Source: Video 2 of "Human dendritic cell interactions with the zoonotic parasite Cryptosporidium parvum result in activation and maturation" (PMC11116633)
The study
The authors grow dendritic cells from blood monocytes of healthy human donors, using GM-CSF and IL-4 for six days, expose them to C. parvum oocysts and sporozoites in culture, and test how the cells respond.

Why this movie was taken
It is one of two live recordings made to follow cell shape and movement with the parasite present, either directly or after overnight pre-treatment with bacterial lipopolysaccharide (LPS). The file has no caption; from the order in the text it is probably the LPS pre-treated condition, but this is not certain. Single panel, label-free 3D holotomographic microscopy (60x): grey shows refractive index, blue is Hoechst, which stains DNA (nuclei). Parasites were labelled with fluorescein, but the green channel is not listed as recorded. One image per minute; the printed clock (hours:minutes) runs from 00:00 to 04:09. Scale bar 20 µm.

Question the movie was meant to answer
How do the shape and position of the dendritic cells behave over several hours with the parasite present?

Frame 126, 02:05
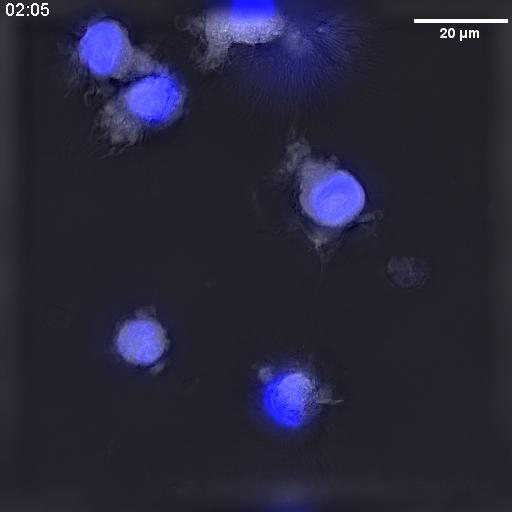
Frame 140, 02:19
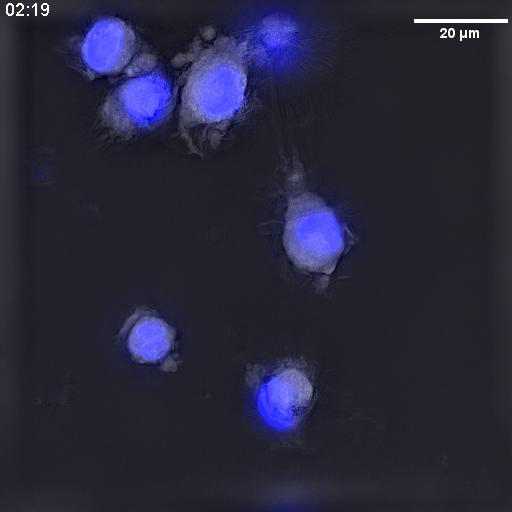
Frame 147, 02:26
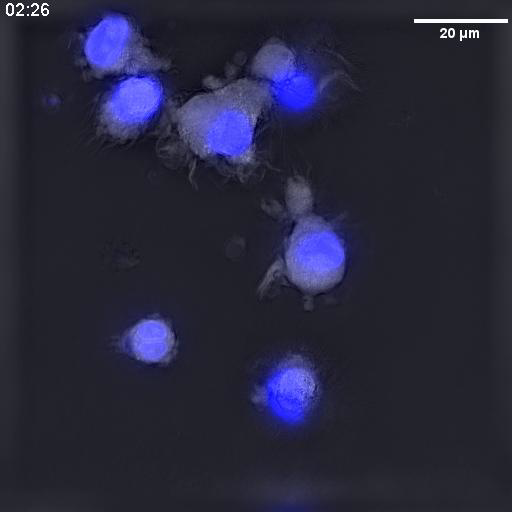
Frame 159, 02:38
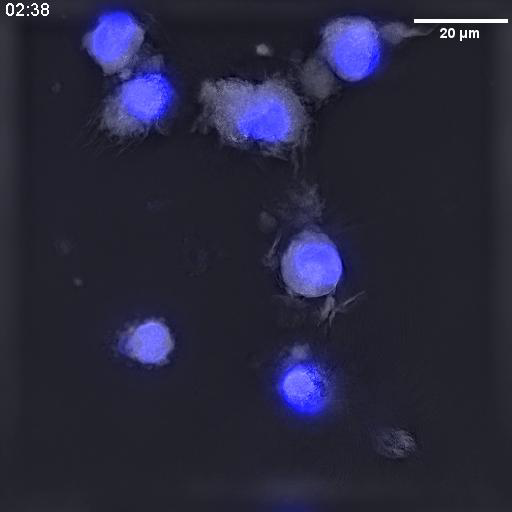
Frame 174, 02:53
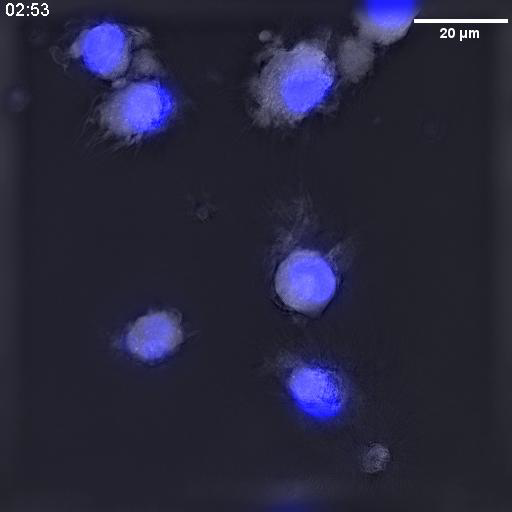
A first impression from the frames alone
Oocyst-sized body moves slowly along a dendritic cell margin, pauses, and is released. Seen: a round 4–5 µm body lies beside the middle cell at 02:26–02:29, next to its thin side process at 02:36–02:38, and against the frayed knob at 02:43. The sampled positions trace about 12 µm in 17 min (roughly 0.7 µm/min), against about 4–5 µm/min for many free rings. It also changes from a faint ring to a more filled disc. My notes record it leaving intact by 02:48. Inference: weak adhesion or transport along a process, followed by failed uptake, would fit and would be the best candidate dendritic cell–parasite encounter here. Slow local flow past the cell, or a rounded piece of the cell's own membrane, could look the same. Identity across sampled frames is likely, not certain.

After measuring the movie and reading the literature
Small drifting sphere briefly stalls beside a cell
One 4–5 µm sphere wanders past a human dendritic cell at about the same speed as other free particles, stalls for about six minutes at the cell's frayed edge and drifts off, so the apparent slow transport along the cell comes from looking at too few frames.

What cannot be tested comes first: no parasite label, membrane dye, depth stack or parasite-free control is available, so what the body is, whether it touched the cell in depth, and why it stopped are all open. This is 1 body at 1 cell.

The first reader saw a small round body inch along a dendritic cell, stop, and leave, and suggested adhesion or transport followed by failed uptake. Every-minute tracking changes that.

The body is real. It enters at left around 02:07, wanders to the middle cell, stops at the frayed knob above it, and leaves to the upper right by about 02:53. It is 4.3–4.7 µm wide.

The slowness is not real. In the reader's 17 minutes it ends 12 µm from its start but travels 43 µm, 2–3 µm each minute. Other free bodies do the same (median 2.8 µm/min), and diffusion predicts similar steps. It does shorten its steps near the cell (rms 3.95 to 2.83 µm/min), which counts mildly for slowing there. Its ring-to-disc change reverses several times while the cell stays sharp, which fits bobbing through focus.

Transport along the process fails: within about 1 µm in one frame, then apart. A push is possible, but 17% of free four-minute stretches go as far.

The pause survives. From 02:39 to 02:45 it moves 0.6 µm net. Shuffling its own steps gives so tight a pause in 1.0–1.6% of runs, so it is probably not chance, although a walk with smaller steps would often produce it. Yet 8 of 20 other linked tracks pause as tightly, including a ring 8 µm or more from the thresholded cell, so the cell need not be the cause. Loose sticking is plausible inference. No cup is seen, so failed uptake has no support. The knob blurs just before departure; that is one coincidence.

Nor is it clearly a parasite: it is smoother than most free rings, though brightness and focus affect that measure. In Video 1 one similar disc lingers by a cell, with no departure: 0 of 1 for the whole sequence.

The source shows attached and engulfed oocysts in stills and traces cells only. Oocysts released by amoebae have been filmed (PMC10443459). What remains is a single, low-interest encounter.

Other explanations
1) Weak, short adhesion or entanglement in the knob (about 50%; a version of the best explanation). For: pause beyond chance by shuffling; loosest-threshold gap 0.6–1.6 µm; shorter steps near the cell; knob sharpness falls 3.3, 2.3, 2.0 at frames 164–166 just before departure. Against: 1 event; 8 of 20 other tracks pause; strict-threshold gaps reach 7 µm; the knob also stays blurred at 167–170; depth unknown.
2) Transport along a process (about 3%). Against: within about 1 µm in 1 frame, then separates.
3) Push by the sweeping process, frames 156–160 (about 10%). For: 12.7 µm in 4 min, net/path 0.84, from the minute it arrives. Against: 17% of 198 free-body windows move as far.
4) Failed phagocytosis (about 4%). No cup seen; one exported view cannot exclude a cup out of plane.
5) Not an intact oocyst: vesicle, bleb or empty shell (about 50%). For: smooth disc, sd/contrast 0.25 against 0.60 for pooled free rings. Against: size fits; target ratios reach 0.44 in a dim frame and the target is brighter than the rings (15.9 against about 11), which lowers the ratio; the core-versus-ring score did not separate them.
6) Identity switch (about 10%), most likely at faint frames 135–144 or the 7.6 µm jump 166–167.

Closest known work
Nearest: PMC10443459 (opened): C. parvum oocysts filmed with Acanthamoeba 'seemed sometimes to be incorporated... but were always released over time', and oocysts clustered around amoebae. Same: a phagocyte meets oocysts and they leave. Different: amoebae, known oocysts, apparent incorporation. Left as new here: only one minute-by-minute track of an unlabelled sphere stalling by a dendritic cell, with no cause shown.
PMC11116633 (source, opened): attached and engulfed oocysts in stills; no contact-and-leave track.
PMC10470472 (opened): bovine neutrophils with C. parvum under the same kind of microscope; its images were maximum-intensity projections, a warning about depth. No particle track in the passages read.
PMC3809565 (opened): live video of Candida uptake from contact to ingestion; no transient release in the passages read.
PMC6689027 (abstract only): laser-trapped beads on filopodia.

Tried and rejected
A fully automatic backward track lost the body at frames 126–127, 129 and 132; re-read by eye. Blue excess inside the disc gave no usable DNA signal: 9–13 units away from cells, higher only near nuclear haze. A core-versus-ring score did not separate the target from free rings. Video_1 tracking before 167 and after 182–183 was not used. Near-versus-far pausing by window was uninformative near cells (0 of 9), so tracks were compared (8 of 20). Linking allowed at most 32 px per frame, which trims large free steps.

